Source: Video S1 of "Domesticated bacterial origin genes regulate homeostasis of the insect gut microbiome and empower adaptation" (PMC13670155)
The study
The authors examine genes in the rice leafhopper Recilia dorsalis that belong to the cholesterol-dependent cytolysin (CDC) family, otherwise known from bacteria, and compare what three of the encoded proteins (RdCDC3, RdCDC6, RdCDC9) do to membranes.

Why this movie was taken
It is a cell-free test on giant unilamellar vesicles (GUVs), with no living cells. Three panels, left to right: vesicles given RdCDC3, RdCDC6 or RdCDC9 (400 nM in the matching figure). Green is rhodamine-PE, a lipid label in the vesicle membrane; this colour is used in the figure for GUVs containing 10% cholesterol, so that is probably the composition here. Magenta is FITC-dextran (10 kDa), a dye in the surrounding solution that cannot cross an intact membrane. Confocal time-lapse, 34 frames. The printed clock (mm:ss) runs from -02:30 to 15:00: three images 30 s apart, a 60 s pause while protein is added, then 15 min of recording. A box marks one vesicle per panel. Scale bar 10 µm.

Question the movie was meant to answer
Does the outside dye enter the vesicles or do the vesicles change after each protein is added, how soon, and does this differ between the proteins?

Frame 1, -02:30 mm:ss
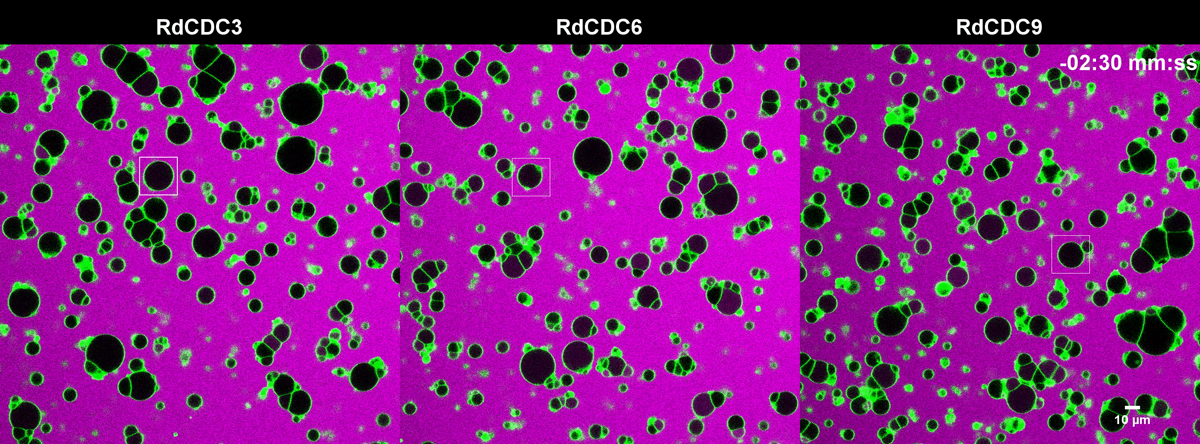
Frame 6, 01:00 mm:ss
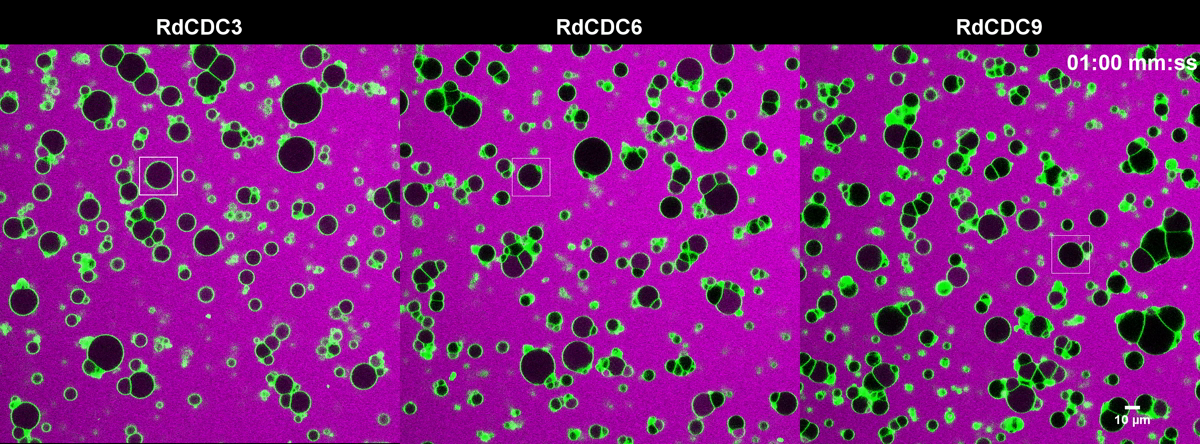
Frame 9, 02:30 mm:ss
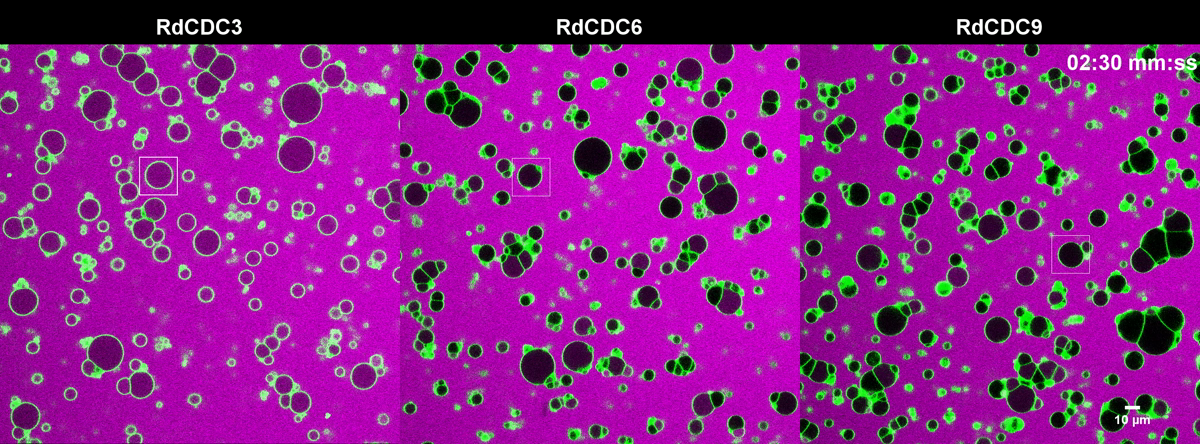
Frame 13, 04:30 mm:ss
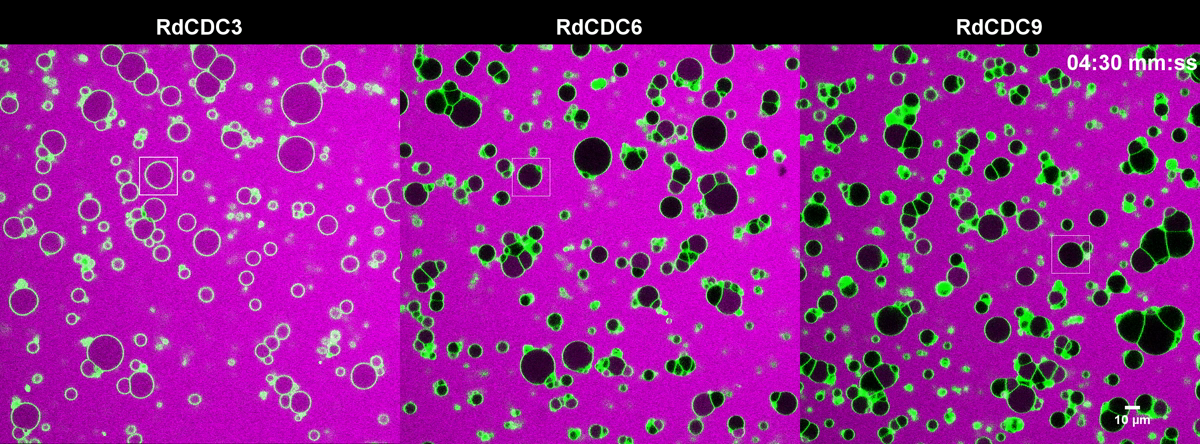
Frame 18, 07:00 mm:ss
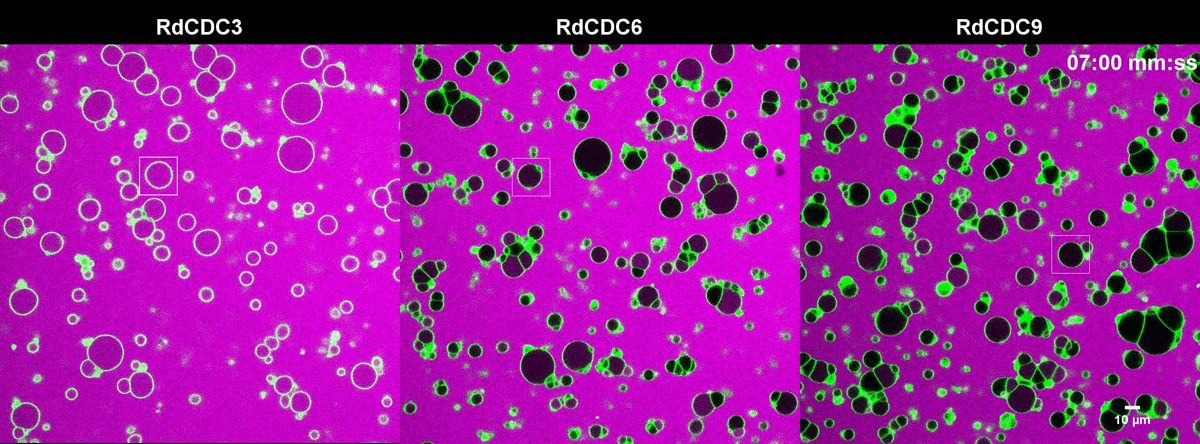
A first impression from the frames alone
RdCDC3 clusters unzip while they fill, though some large flat contacts survive. Seen: before protein, small vesicles are pressed into polygons with bright lipid-rich junctions. As FITC-dextran enters, many small neighbours round up and keep only point contacts. Clusters in the other two samples keep their polygonal walls to the end. The change is selective, because the large chain and three-vesicle group near the top of the RdCDC3 sample keep shared walls to 15:00. Established: contact shape reflects a balance between adhesion and membrane tension. Inference: leakage may remove an osmotic stress that kept vesicles deflated and pressed together, or bound protein may act as a spacer or raise tension. Either would be a mechanical effect separate from dye entry.

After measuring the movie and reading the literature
RdCDC3 vesicles fill, then shrink and separate
In 28 of 29 touching pairs of artificial membrane bubbles measured in three recordings, the leafhopper protein RdCDC3 was followed by loss of flat contact, mostly minutes after the bubbles had filled with outside dye and while lone bubbles were also getting smaller; the cause is untested.

What could not be tested comes first: no movie offers buffer alone, a pore-dead RdCDC3 or a z-stack, so cause is inferred, and the figure images could not be opened.

Before protein is added, vesicles sit on glass in clusters, flattened against one another with bright shared walls. The first reader saw clusters 'unzip' under RdCDC3 while larger contacts survived. Contact loss is confirmed; timing and selectivity need correcting.

I fitted circles to touching vesicles and followed how far they overlap. Under RdCDC3 overlap fell in 28 of 29 pairs in three fields at 10% cholesterol: medians 0.15 to 0.05, 0.30 to 0.08 and 0.24 to 0.02 over the recording. RdCDC6 and RdCDC9 panels ended at 0.25-0.34, near where they began. PLO, with only four pairs, fell partly and late (0.37 to 0.25; 0.23 to 0.08), so the effect is not shown to be unique to RdCDC3.

Three things happen. At protein addition, before dye enters, vesicles lose apparent radius and contact in one step; PLO vesicles do so more strongly, so this belongs to the addition. As dye enters, neighbours' centres move apart by about 5% at constant radius in two of three fields, and barely in the third. Later, apparent radii fall: isolated large vesicles reach 0.80-0.87 under RdCDC3 and 0.99-1.04 under RdCDC6, RdCDC9 and PLO. Half-filling takes 1-2 min and half the contact loss 7-10 min; loss lagged filling in 26 of 29 pairs. The top chain and triple also lose much of their flat walls, and loss does not depend on size.

Focus drift contributes: small rings blur, and in Video S2 focus alone explains the radii up to frame 18 as well as shrinkage does. By frame 34 shrinkage fits better in all three fields. Osmotic release may explain the early separation but fits the slow shrinkage poorly. The likeliest cause, at about 45%, is continuing membrane removal after poration. Listeriolysin O, a bacterial relative, dissolves membrane at this cholesterol content and depletes large vesicles.

The paper reports 'gradual deformation' after penetration at 10% cholesterol and, by its legends, plots only dye. What is left as new is the timing of contact loss and shrinkage, a modest detail of a mentioned effect. Deciding tests: matched buffer alone, a fixed-size pore, and z-stacks with total rhodamine per vesicle.

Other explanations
1. Osmotic relaxation (first reader's idea), about 20% as main cause. For: GUVs hold 300 mM sorbitol and protein was purified in 200 mM NaCl with 10% glycerol, so addition may be hyperosmotic (inference; added volume and final buffer not given); vesicles shrink at addition in several panels. Against: slow shrinkage continues long after dye has equilibrated. Buffer-alone control missing.
2. Bound protein as spacer or raising tension, about 10%. Compatible with early separation; needs a pore-dead mutant. Does not explain isolated shrinkage.
3. Focal drift or settling, about 15% as main cause and a real contributor. For: small rings thicken from 2.5 to 5.5 px by frame 34; S2 to frame 18 is fitted by focus alone. Against: a focus change should not move centres; large vesicles shrink too; RdCDC9 panels do not change.
4. Leak by any toxin loosens contacts, about 10% and not excluded. For: PLO medians fall late (0.37 to 0.25, 0.23 to 0.08) and one PLO chain looks partly rounded; in RdCDC6 S1 more filling tends to go with smaller radius (rho -0.62, p=0.054). Against: among partly filled PLO/RdCDC6 pairs many keep overlap (0.23 to 0.23, 0.40 to 0.40, 0.34 to 0.38), others fall (0.26 to -0.09, 0.20 to 0.08, 0.40 to 0.12). They had been filled only briefly.

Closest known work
Nearest: PMC4841516 (opened): listeriolysin O, a bacterial CDC, permeabilises DOPC/cholesterol GUVs and progressively dissolves membrane, also at 10 mol% cholesterol; large GUVs are lost, with lysenin and no-cholesterol controls unaffected. Same: CDC, cholesterol need, pores then membrane loss. Different, and what is left as new: time course of single-vesicle shrinkage and of vesicle-vesicle contact loss after filling, for an insect CDC. PMC5082891 (opened by find words): nystatin pores make cells rounder with smaller footprints, explained osmotically by swelling; here vesicles appear to shrink. PMC10656516 (opened by find words): osmotic shock and blisters in adhesion patches on a bilayer; no pores in the passages read. Other searches: titles and openings only.

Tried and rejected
Large contacts spared: rejected. Rounding alongside filling: rejected, half loss mostly lags (26 of 29). Focus only: disfavoured in S1 and S3 and at frame 34 in S2, not excluded in S2 to frame 18. Centre separation as sole proof: not relied on; at frame 18 S2 RdCDC3 does not differ from S2 RdCDC6 (p=0.61), S3 does not differ from RdCDC9 (p=0.79), and RdCDC6 S2 itself drifts +2.7%. First pair tracker gave few and noisy pairs, so stricter jump filters were used. PLO comparison: 4 pairs per reference, underpowered and mixed. Video S3 holds each time point about three times; one of three was used.

